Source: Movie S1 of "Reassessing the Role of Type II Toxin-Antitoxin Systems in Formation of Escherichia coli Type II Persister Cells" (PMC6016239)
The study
Persisters are rare cells in a clonal population that survive an antibiotic and regrow after its removal. The authors re-test, in populations and single cells, a proposed role for toxin-antitoxin (TA) systems in forming them.

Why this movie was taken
To follow single cells with a TA reporter before, during and after ampicillin. E. coli MG1655 (wild type) carries a single-copy plasmid with the yefM-yoeB promoter driving mScarlet-I (red; reports promoter activity), over a transmitted-light image. Stationary-phase cells in a microfluidic plate are perfused with MOPS medium for 3 h, then with ampicillin (100 µg/ml) for 5 h, then with fresh medium for 16 h. One image every 15 min; clock (h:min) at bottom right. There are 12 panels, in three rows of four, of cells selected by the authors; arrows (green in the top row, white below) point to individual cells. The corner number is the multiplication of red intensity, so redness cannot be compared directly between panels. Scale not given.

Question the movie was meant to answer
Is a cell's reporter level before ampicillin related to what happens to it during treatment and after removal?

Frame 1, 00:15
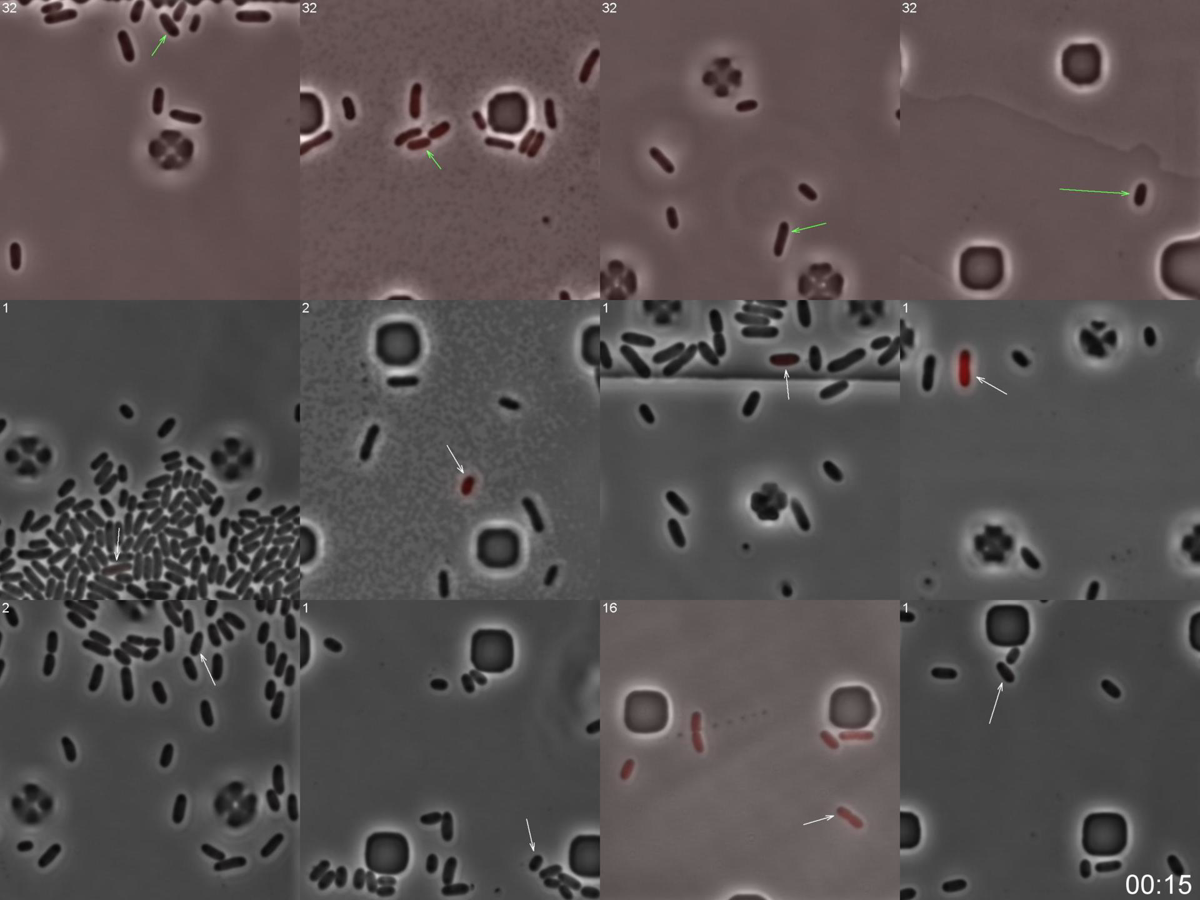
Each rod is an *E. coli* cell held in a flow chamber, carrying a yefM-yoeB promoter that drives mScarlet-I. From other work, YoeB is a toxin that cuts mRNA at the ribosome, while the labile antitoxin YefM neutralises it; together they repress their own promoter. Proteolysis of YefM can therefore raise transcription, but promoter activity does not prove that free toxin is acting. mScarlet-I is also long-lived, so a cell's signal records past expression, diluted by growth.

Ampicillin blocks the cross-linking of peptidoglycan and typically lyses cells that are building wall. The experiment asks whether cells with a high reporter before the drug survive and regrow more often than dim ones.

At 15 minutes into fresh medium, the cells are still mostly short, separate rods, as expected of stationary-phase cells in lag, and all are phase-dark, suggesting intact, dense cytoplasm. Reporter levels already differ within single panels: several arrowed middle-row cells stand out at multiplication 1 or 2 beside neighbours with no visible signal. These cells probably made their mScarlet-I before the movie began. The top-row cells need 32-fold multiplication, which also lifts the background, so their expression is low. Most arrowed bottom-row cells do not stand out from their neighbours.

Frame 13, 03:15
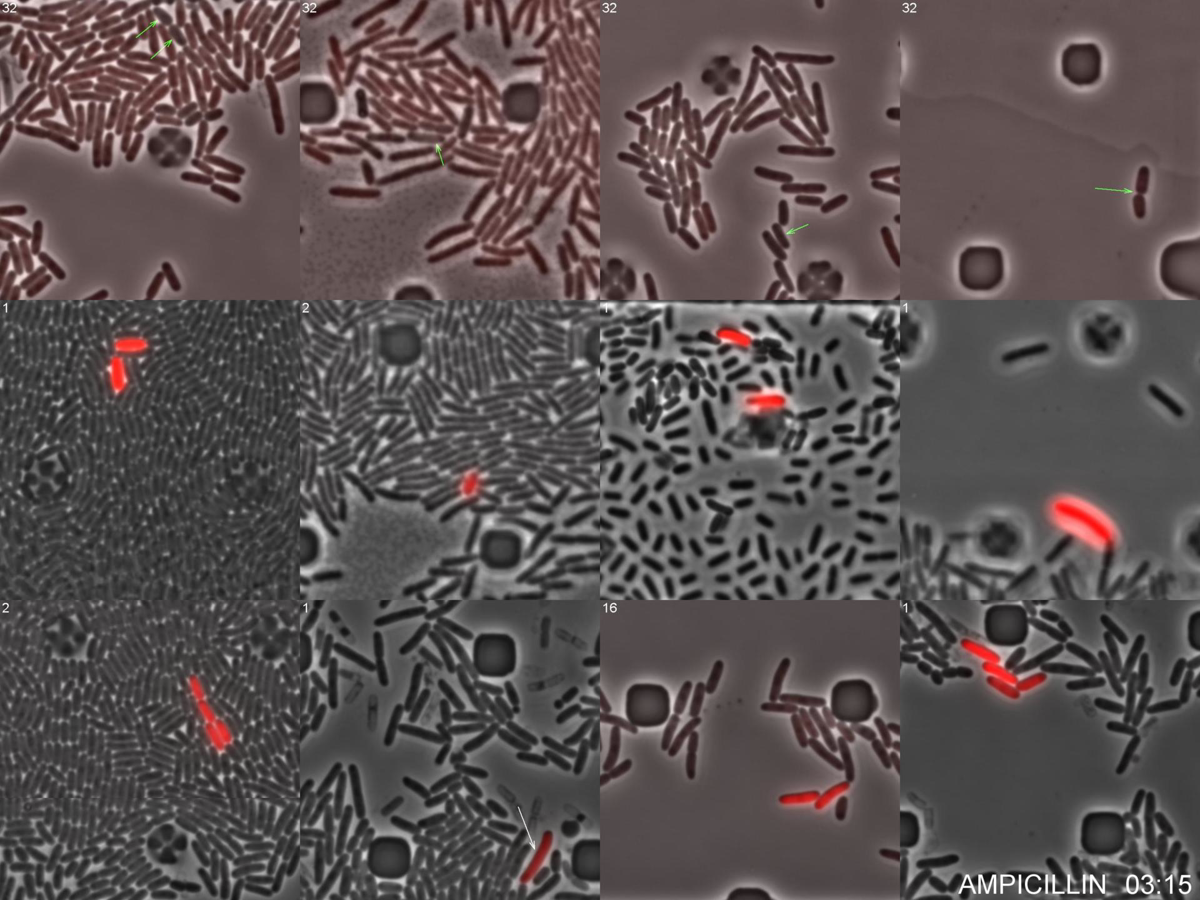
In fresh medium, most cells left lag and resumed wall synthesis: they elongated, divided and filled much of several chambers. Growth is uneven, and the arrowed top-row cells are among the slow ones. The first has divided once while neighbours crowd around it, the second has lengthened without dividing, and the fourth is only now constricting. A short reporter-positive cell in the second middle-row panel also stays undivided, and another in the fourth elongates without dividing.

The yefM-yoeB reporter rose strongly in selected cells despite dilution by growth, probably by new synthesis after feeding. Bottom-row cells that began inconspicuous switched on, and in the last panel one gave about four bright descendants. High promoter activity therefore does not by itself mean arrest. Nor does slow growth mean high activity: the slow arrowed pair in the first top-row panel shows less reporter than its faster neighbours, although dilution should have been weaker in it. In the 16-fold panel, one of two joined cells brightened while its partner stayed dim, suggesting divergence between sisters.

Ampicillin has just arrived, at 03:00, and pale ghosts in two bottom-row panels indicate that lysis has begun among unbright neighbours; the bright cells remain intact so far.

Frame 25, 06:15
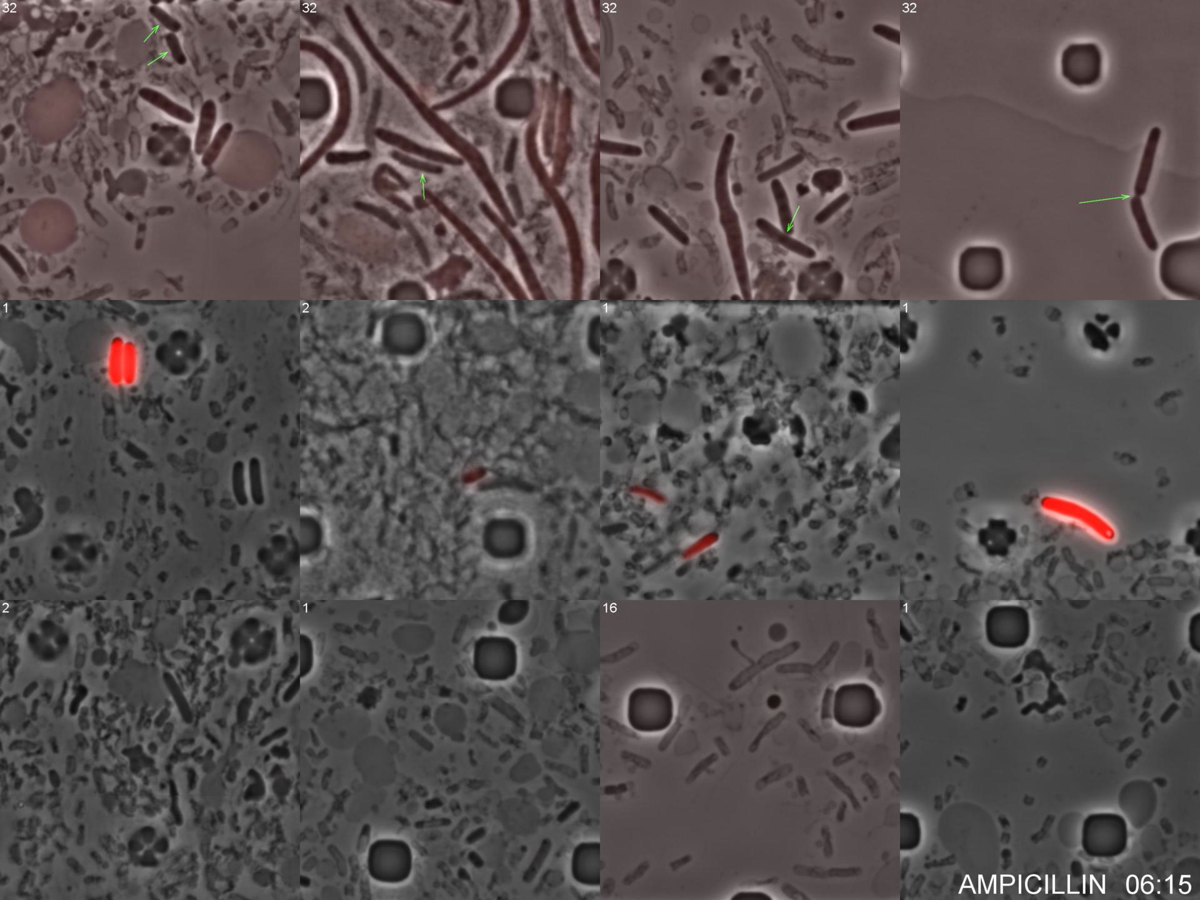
Ampicillin has now lysed most of the population, mainly between about 03:30 and 05:30, leaving pale ghosts and large swollen spheres; many filaments in the second top-row panel still hold out. Cells that kept building wall without proper cross-linking probably swelled and burst.

High reporter does not separate survivors from the lysed. Every bright bottom-row cell lost its signal and lysed, the 16-fold pair by 03:45 and the last by 05:15, as mScarlet-I escaped with the cytoplasm. The bright middle-row cells persist, but the arrowed low-reporter top-row cells also remain intact, as do two rods without visible reporter in the first middle-row panel.

Slow growth may matter more. Neighbours in the second top-row panel became long filaments, probably because septal wall synthesis was blocked, and many burst, whereas the arrowed top-row cells lengthened only about two-fold in three hours. They are slow rather than fully dormant. This fits other work, in which ampicillin survivors from stationary-phase samples came mostly from non-growing cells (PMC12074638). The bright middle-row pair in the first panel also lengthened briefly, then stopped. In the second and third middle-row panels, reporter faded gradually without lysis, perhaps through slow leakage or photobleaching. Phase-dark cells are not yet proven persisters; regrowth must show that.

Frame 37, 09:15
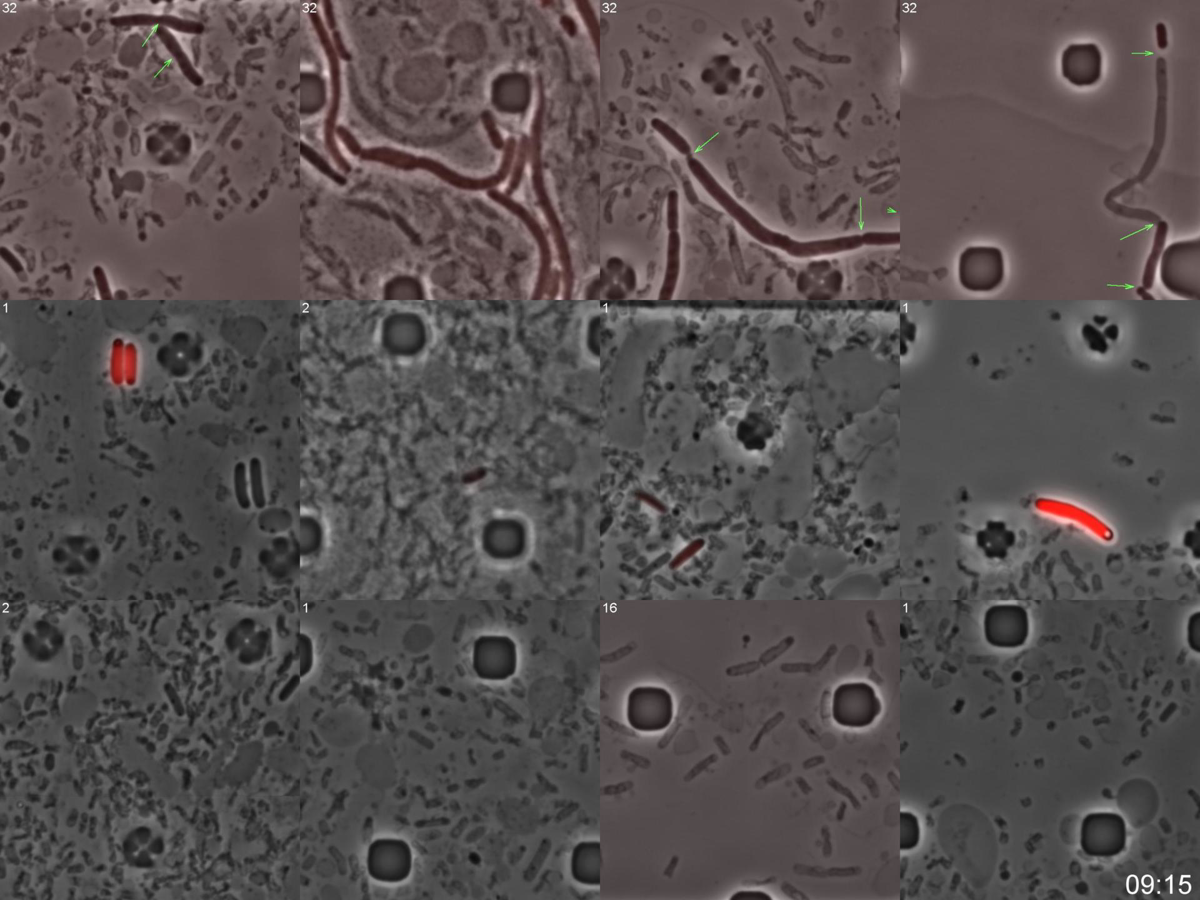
With ampicillin removed at about 08:00, the low-reporter top-row cells are the ones recovering, and they do so as filaments. In the second and third panels they had already sped up during the last one to two hours of drug, just as the larger neighbouring filament in the second panel lysed; the first-panel pair lengthened mainly after removal. Growth continues and septation resumes: constrictions appear near the poles in the third panel, and the second-panel filament is already being cut into rods. Septal synthases are probably regaining activity.

Recovery can still fail. In the last panel, the two sisters had never separated, and their old constriction at the bend smoothed out as they grew into one filament. Its middle turned pale between 09:00 and 09:15, with a faint bleb beside the bend, while the end pieces stayed phase-dark. The newer septa had apparently already sealed off compartments, so lysis, perhaps from lingering wall damage, spared the ends.

The bright or fading middle-row cells show no regrowth 75 minutes after removal, and their two reporter-negative neighbours show no division. Because the bright cells are not growing, dilution cannot explain their fading signal. They may be in long lag, or dead but unlysed. No bottom-row cell recovers.

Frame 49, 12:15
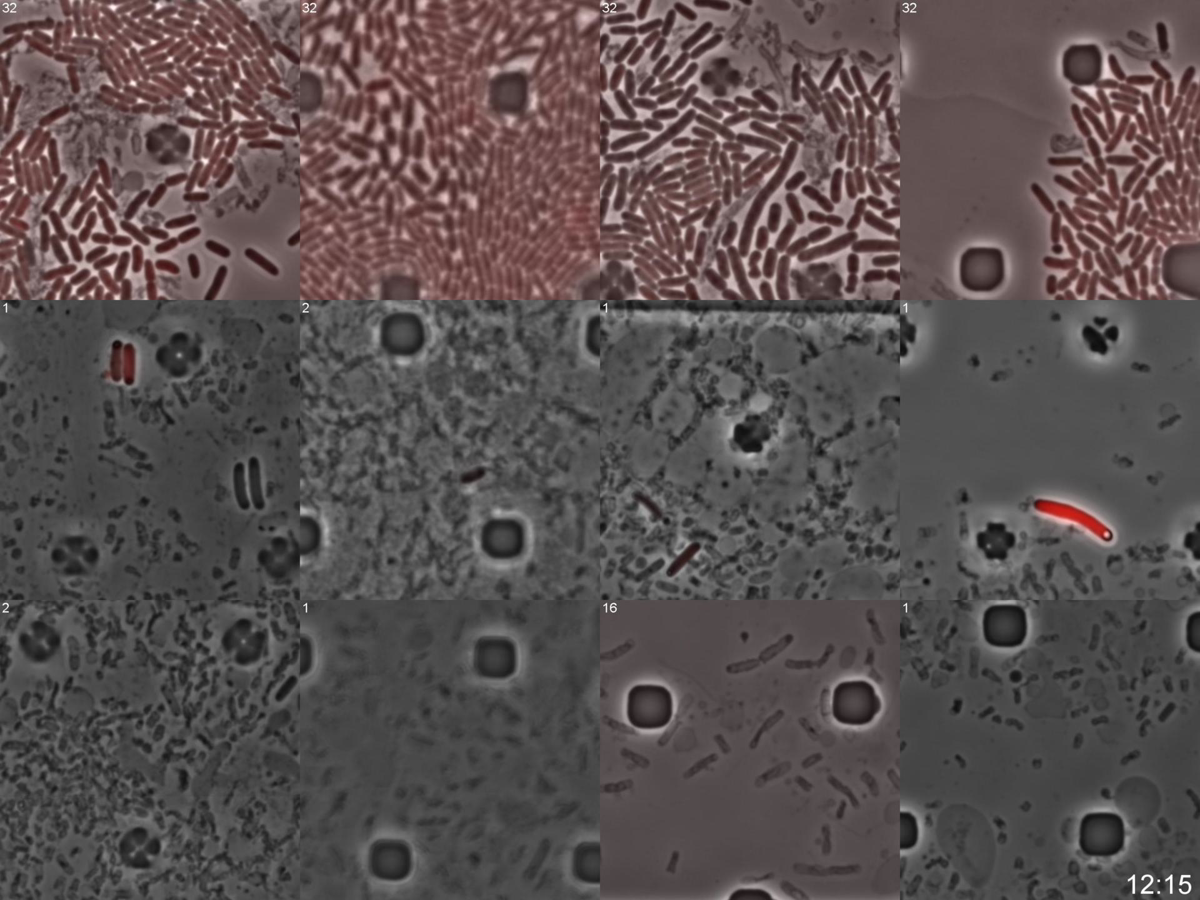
The low-reporter top-row survivors are now proven persisters: their filaments have cut themselves into normal-length rods that multiply into colonies, joined by unarrowed survivors at the edges. Several divisions come close together, most quickly in the second panel, whose filaments are mostly rods by 10:15 and crowd the chamber by 11:15. Probably the filaments kept replicating DNA while septation was blocked, as measured in ampicillin filaments of an evolved tolerant strain (PMC7394356). In the third panel, rods bud off near the poles first, while long central pieces remain until about noon. In the last, the lower end piece founds the colony, but the upper one, though phase-dark, neither grows nor divides.

The descendants keep low reporter, so regrowth needs no strong yefM-yoeB induction. No intact middle-row cell divides, though one of the two reporter-negative rods in the first panel has lengthened slightly. The bright pair there fades in parallel until 12:00; at 12:15 the left cell abruptly loses about half its remaining signal, with a small reporter-positive spot beside it, suggesting its envelope has just failed. Phase-dark integrity is therefore a poor proxy for viability. These cells were hand-picked, so the contrast gives no survival frequency.

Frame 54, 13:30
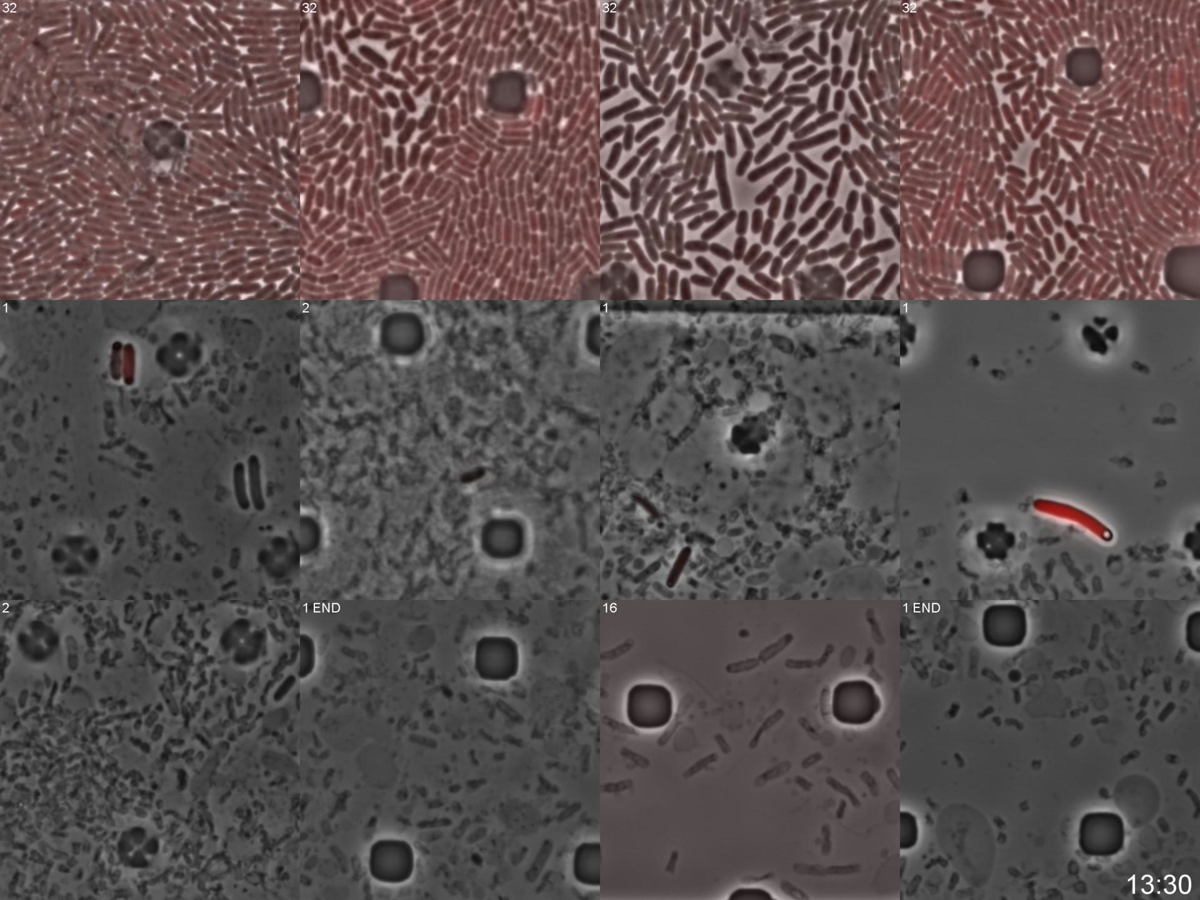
The persisters' descendants are now in steady growth, and their expanding colonies fill the low-reporter chambers. In the last top-row panel the cell front advances, rods enter beside the lower pillar from 12:45, and between 13:00 and 13:15 a second packed mass arrives from the opposite side and the remaining space fills at once. Not every cell there need therefore descend from the marked survivor, and the slow upper piece is lost in the crowd. In the first panel, growth pressure sweeps most lysis debris away. The remaining long rods in the third panel are largely replaced by short ones, as expected once division keeps pace with elongation.

The reporter-carrying middle-row cells neither elongate nor divide five and a half hours after removal. The left cell of the first-panel pair is nearly empty of reporter by 12:30, while its partner fades slowly and evenly; since both share the same illumination, bleaching cannot explain the sudden loss, which favours rupture or leakage. One reporter-negative rod in that panel has lengthened by about a sixth since 09:15 without dividing, so it is probably alive or only slowly failing. The second-panel cell has nearly lost its reporter, suggesting little replacement synthesis. The fourth cell now dims too, at constant length. Two bottom-row recordings end here, still without regrowth.

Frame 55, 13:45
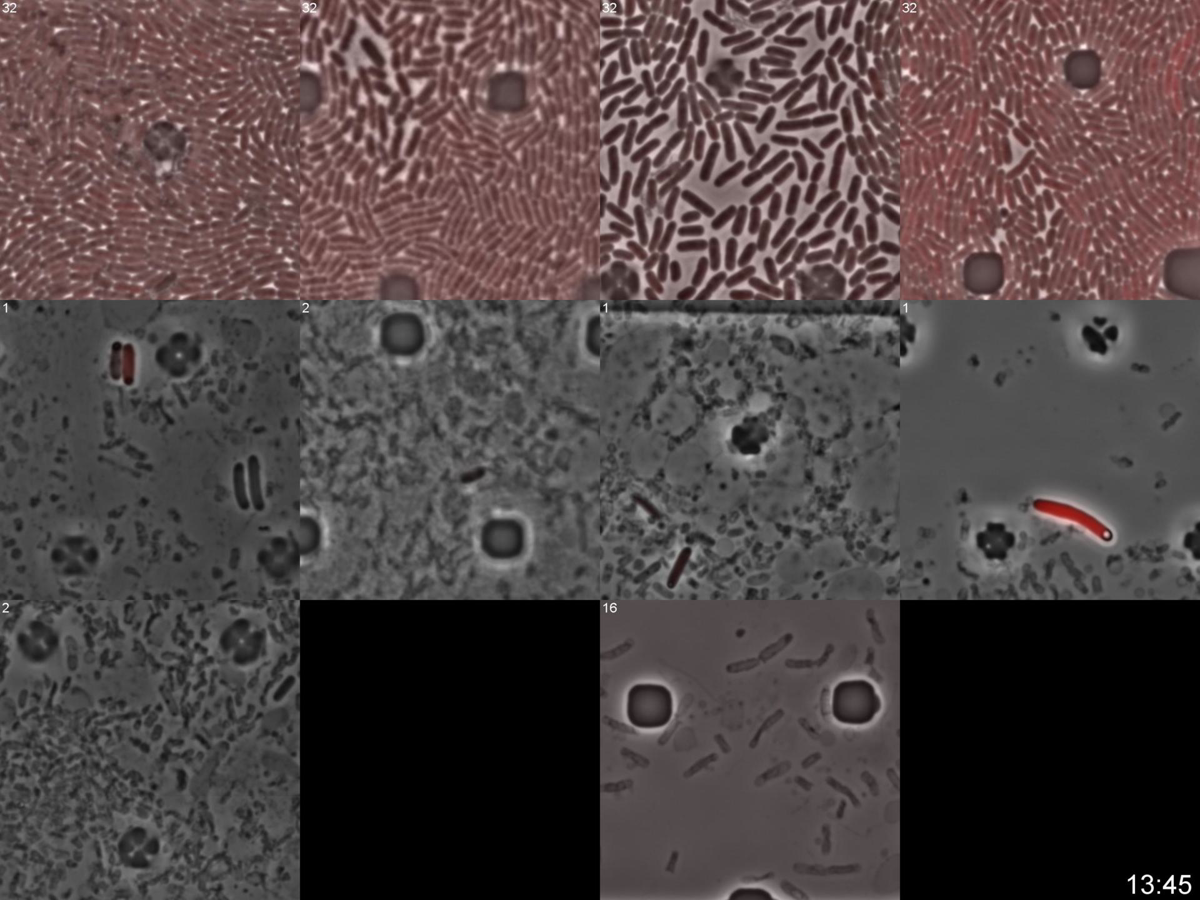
The persisters' descendants keep growing, while the intact middle-row cells stay as they were. In the last top-row panel the colony closes most of the remaining gap near its centre. In the third panel rods shift and the open patch changes shape rather than filling; 15 minutes is probably less than one full division cycle. The slightly stronger reporter haze in the crowded parts of the last panel, at 32-fold multiplication, may be mostly summed light from packed cells, but a few neighbouring rods near one edge stand out individually, as does one rod at the edge of the third panel. Promoter activity may therefore vary modestly among the descendants.

The middle-row cells show no elongation, septum or clear reporter change in this interval, and their two reporter-negative neighbours change too little to measure. One phase-dark rod at the edge of the first bottom-row panel is also intact but not growing, again showing that escaping lysis is not the same as recovering. The two blank bottom-row panels are ended recordings, so later regrowth there can no longer be assessed.

